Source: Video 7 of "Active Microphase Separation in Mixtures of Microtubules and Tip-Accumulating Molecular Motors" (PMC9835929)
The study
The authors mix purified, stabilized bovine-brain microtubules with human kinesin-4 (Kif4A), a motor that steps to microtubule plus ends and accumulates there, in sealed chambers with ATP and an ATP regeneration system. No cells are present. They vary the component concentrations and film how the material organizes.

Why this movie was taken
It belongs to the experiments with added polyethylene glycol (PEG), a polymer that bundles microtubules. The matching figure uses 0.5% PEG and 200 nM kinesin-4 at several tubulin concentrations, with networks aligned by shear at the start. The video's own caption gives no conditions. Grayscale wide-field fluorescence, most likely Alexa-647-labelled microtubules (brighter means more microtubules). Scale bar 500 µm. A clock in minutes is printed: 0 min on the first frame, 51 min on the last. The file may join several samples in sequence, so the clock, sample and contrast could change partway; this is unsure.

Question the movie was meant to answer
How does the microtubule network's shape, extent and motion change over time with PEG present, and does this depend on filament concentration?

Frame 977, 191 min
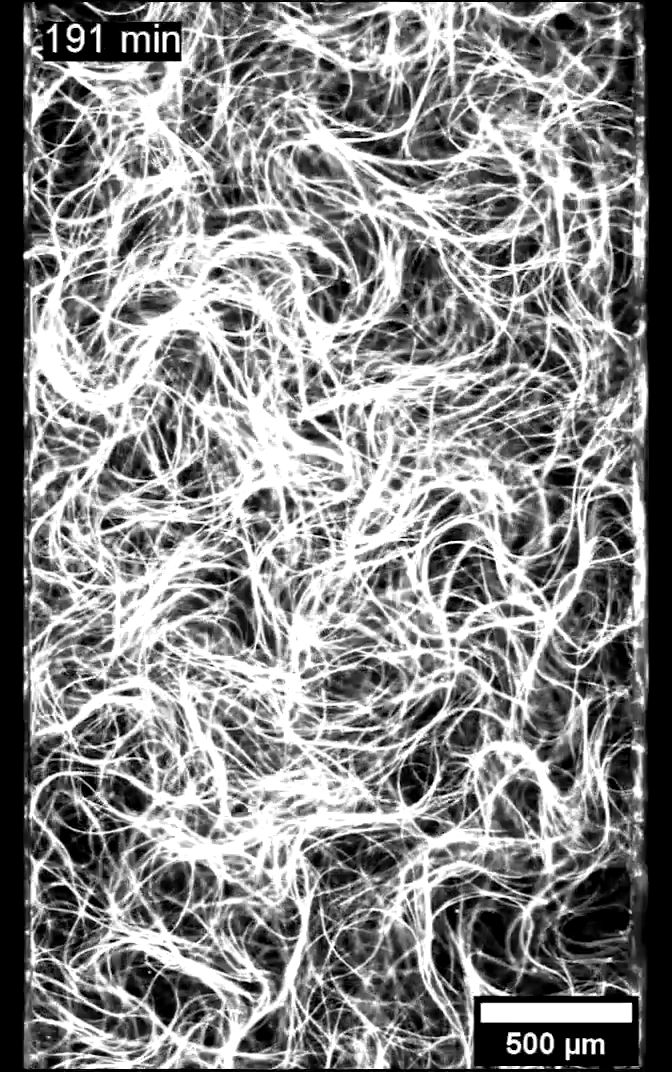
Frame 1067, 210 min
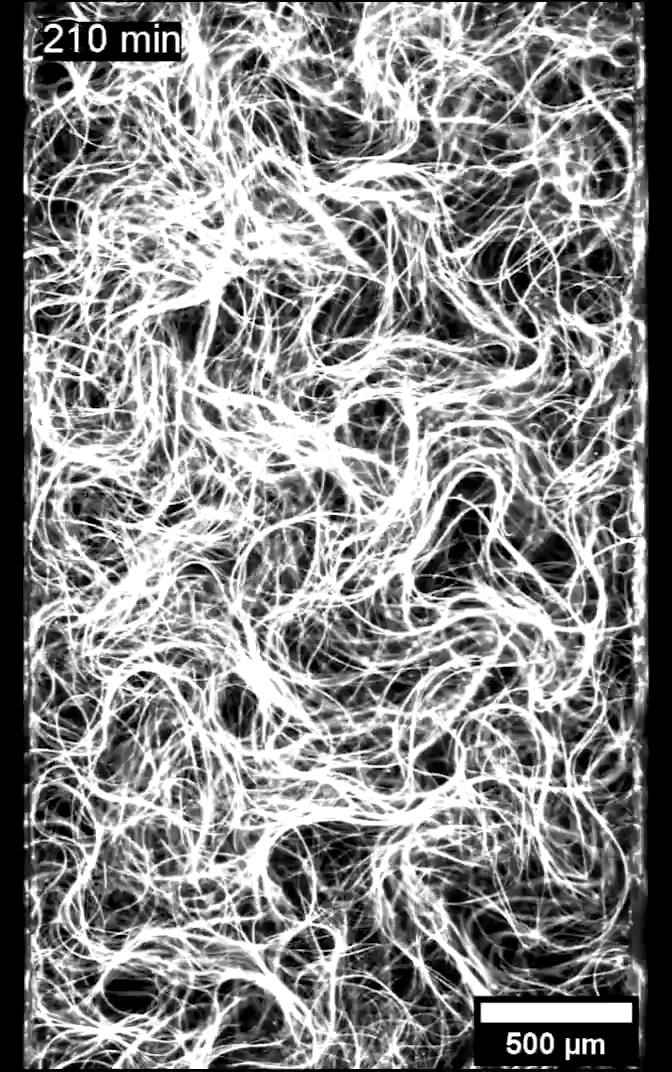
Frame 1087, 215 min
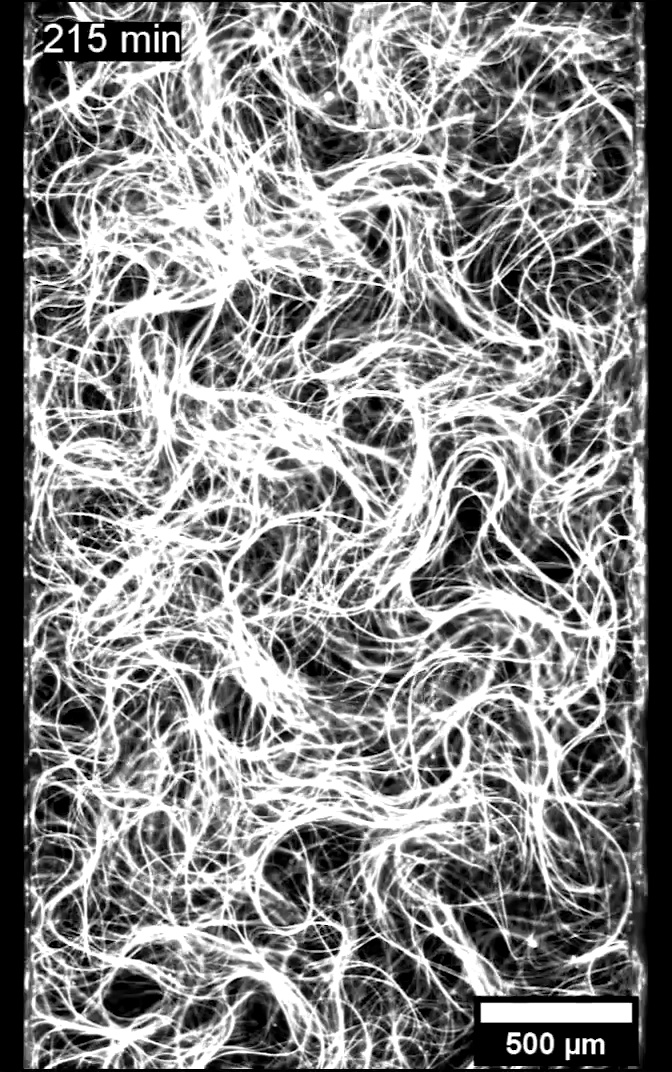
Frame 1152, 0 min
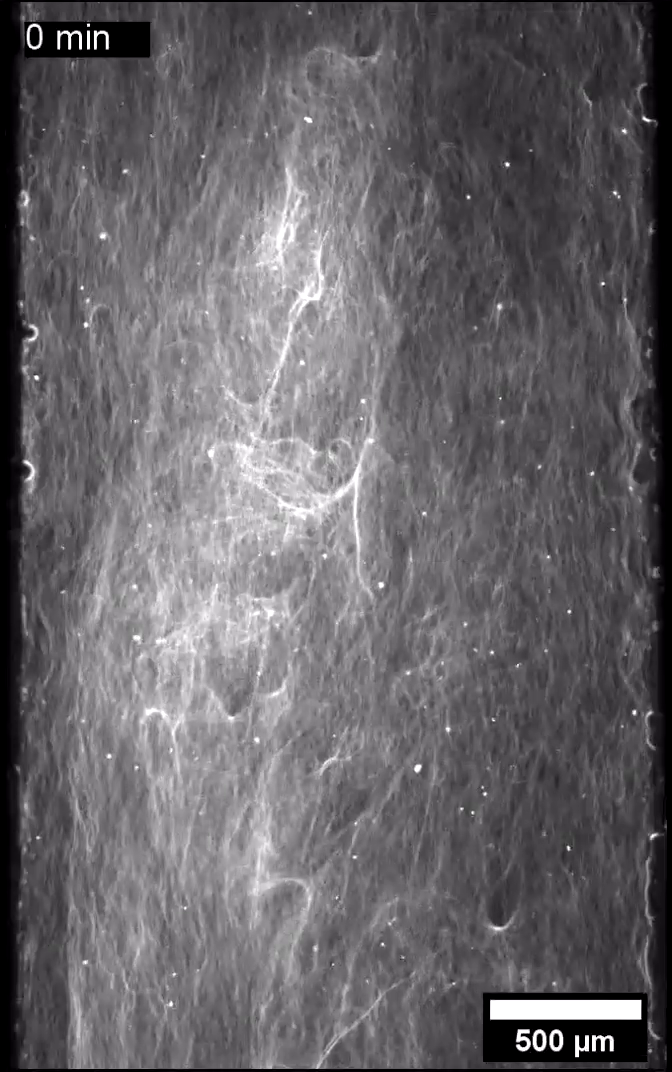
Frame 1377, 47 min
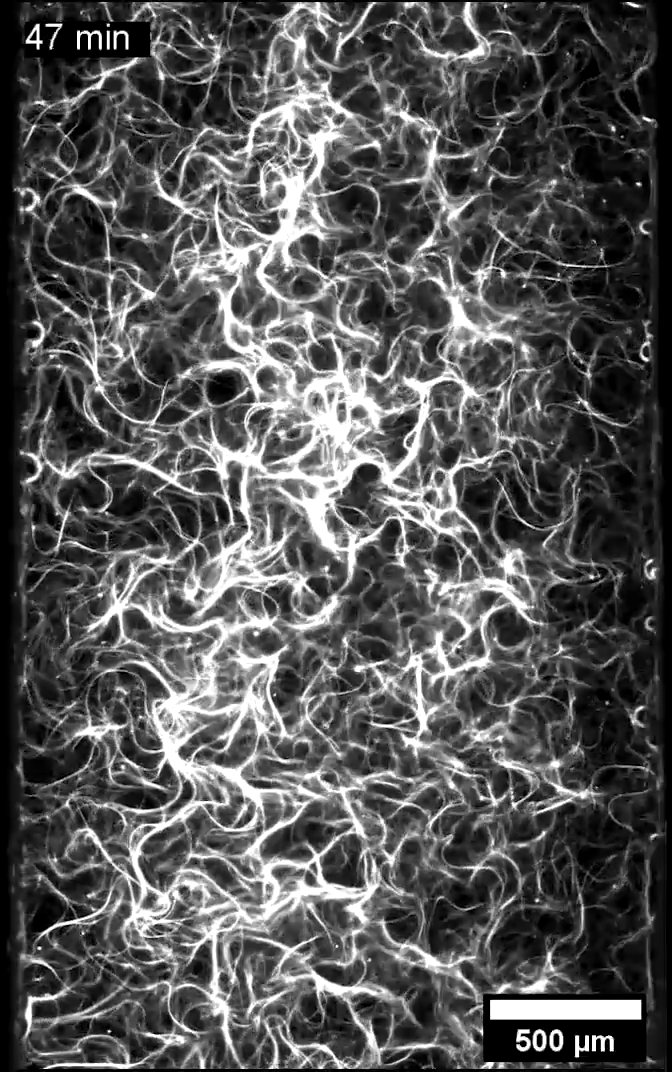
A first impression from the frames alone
Evenly spaced transverse bands may be filament layers or out-of-plane folds instead of ordinary in-plane buckles. Seen: an almost uniform lengthwise-aligned sheet becomes cross-striped within minutes, with spacing about 0.14 mm (my notes). At 9 min the close-up shows bright lines running across the chamber, with fine strands still running lengthwise between them and fringing them like a comb. In-plane buckling should turn most filaments into sinuous waves, yet many strands between the bands look nearly straight. Inference: the sheet may fold through its depth, so bands are filaments seen end-on. Alternatively, kinesin-4 may gather plus ends into transverse sheets, a layered precursor of asters. The notes treat this mainly as extension-driven buckling, so the early 'extensile' phase may already contain plus-end sorting.

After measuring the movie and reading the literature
Stripes in a microtubule sheet: probably through-depth folds
In one 10 µM chamber, a lengthwise-aligned microtubule network develops bright crosswise stripes about 0.12 mm apart within minutes; side-to-side waves do not reproduce them, and through-depth folding is the likeliest cause, but no depth imaging exists to separate folding from gathering of material along the filaments.

No depth stack, motor channel or second 10 µM chamber is available, so the cause of the stripes cannot be settled here. What can be settled is that they are real and that side-to-side waves alone do not reproduce them.

A microtubule network that pushes itself longer cannot stay straight: it bends sideways or folds through the chamber depth. In this one chamber, bright crosswise stripes appear by 2-3 min and saturate near 9 min. At about 5 min, 5 of 5 interior strips are periodic above the starting baseline, with spacing 120-133 µm, a little under the first reader's 140 µm. Coherence across the chamber is only moderate. Clipping does not explain them.

In 0 of 5 interior strips does in-plane tilt alternate above baseline. The same measure detects alternation at the right wall (period about 323 µm) and in 3 of 7 strips of the 13 µM sample; the left wall is not clear. I also imposed in-plane waves on the first frame: 0 of 8 versions produced stripes. A simulated fold with 30-degree slopes produced stripes of similar strength and no tilt signal, but so did simulated gathering of material along the filaments.

I favour folding at about 60%, mainly because neighbouring material visibly bends and because related gels fold. Folding, its wavelength near 240 µm and its extensile cause are inferred. Against it, sharpness does not vary with the stripes, wall bends and interior stripes are not phase-related, and clean-region brightness rises about 10%. Gathering is the main rival (20%): the more contractile 4 µM sample lacks clear stripes, but that is indirect.

Plus-end layering is unlikely (8%) but not directly tested. The spacing is about 25 filament lengths, and the stripe pattern is forgotten in 3 of 4 strips by about 49 min and in all by about 63 min, before asters dominate.

The source paper calls the early state 'bendlike patterns' suggestive of extensile stress. Its Fig. 8a shows 2, 16 and 50 min, missing the clearest stripes, and Fig. 9 labels phases only. In PMC9617906, kinesin-1 gels either bend in-plane or buckle out-of-plane, confirmed by confocal. If folding is confirmed, what is new is the same instability with kinesin-4 and PEG. A depth stack at 4-9 min with labelled kinesin-4 would decide.

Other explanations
A. Axial gathering of material along the filaments without folding, about 0.2. Reproduces the bands as well as folding does. Against, indirectly: the more contractile 4 µM sample contracts laterally with no clear transverse bands, and 40 µM without PEG makes lengthwise clumps.
B. In-plane buckling alone makes the interior bands, about 0.08. Against: 0 of 8 simulated waves made bands, and 0 of 5 interior strips show periodic tilt. It does occur at the right wall and in 3 of 7 strips of the 13 µM sample (frames 57, 61; scores 0.50-0.76).
C. Kinesin-4 plus-end layers as aster precursors, about 0.08. Untested directly (no motor channel). Against: spacing is about 25 times the 4.9 µm mean filament length; band pattern correlation is about 0.9 at 9 min, 0.33-0.66 at 16 min, 0.21-0.43 at 23 min, and within 2 null SD of zero in 3 of 4 strips by about 49 min (0.27 vs SD 0.12 in the fourth), all four by about 63 min. In Video 8 / Fig. 8c (a different composition) kinesin segments follow the bend phase.
D. Artefact (saturation, splice, drift), about 0.04. Low saturation and smooth growth at nearly fixed positions.

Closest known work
Nearest opened paper: PMC9617906 (Najma et al., Nat Commun 2022; passages; its figures not seen). SAME: flow-aligned extensile microtubule network in a thin channel (80 µm x 3 mm); periodic deformation that is in-plane bending, out-of-plane buckling (confirmed by confocal) or a superposition; regularly spaced out-of-focus patches in widefield. DIFFERS: kinesin-1 clusters plus PRC1 crosslinker; direction set by ATP, motor, crosslinker and filament length. LEFT AS NEW, if folding is confirmed: the same instability with tip-accumulating kinesin-4 and PEG, at a concentration between contraction and extensile flow. Its out-of-focus patches are NOT reproduced by my sharpness measure.
Not opened, known only from its reference list: Senoussi 2019 (corrugated patterns), Strubing 2020 (wrinkling), Chandrakar 2020 (confinement and bend instability), Sarfati 2022 (crosslinking and depletion), Liu 2006 (stripes). Not opened, abstracts from a check: PMC11268426 (kinesin-14 with depletant), PMC10165807 (patterned extensile stress). A kinesin-4 search listed no gel-buckling paper.

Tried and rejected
Measurements that failed or went against the reading: sharpness alternation absent and band/gap sharpness ratio unchanged from before banding; wall tilt not phase-related to neighbouring interior bands (r -0.14 to 0.15, null SD 0.11-0.15); left-wall tilt not clearly periodic; simulated gathering indistinguishable from folding; 10-degree incoherent in-plane waves undetected. Loss of lengthwise order in bands (0.09 vs 0.18) dropped because band edges bias it. Controls not perfectly clean: a 13 µM strip scores 0.41-0.56 and a 4 µM strip once 0.29 on the intensity test, both at the 160 µm window edge except for frame-to-frame variation in smaller scores, so taken as window-edge rises rather than 120 µm bands. First autocorrelation script crashed and was rerun.

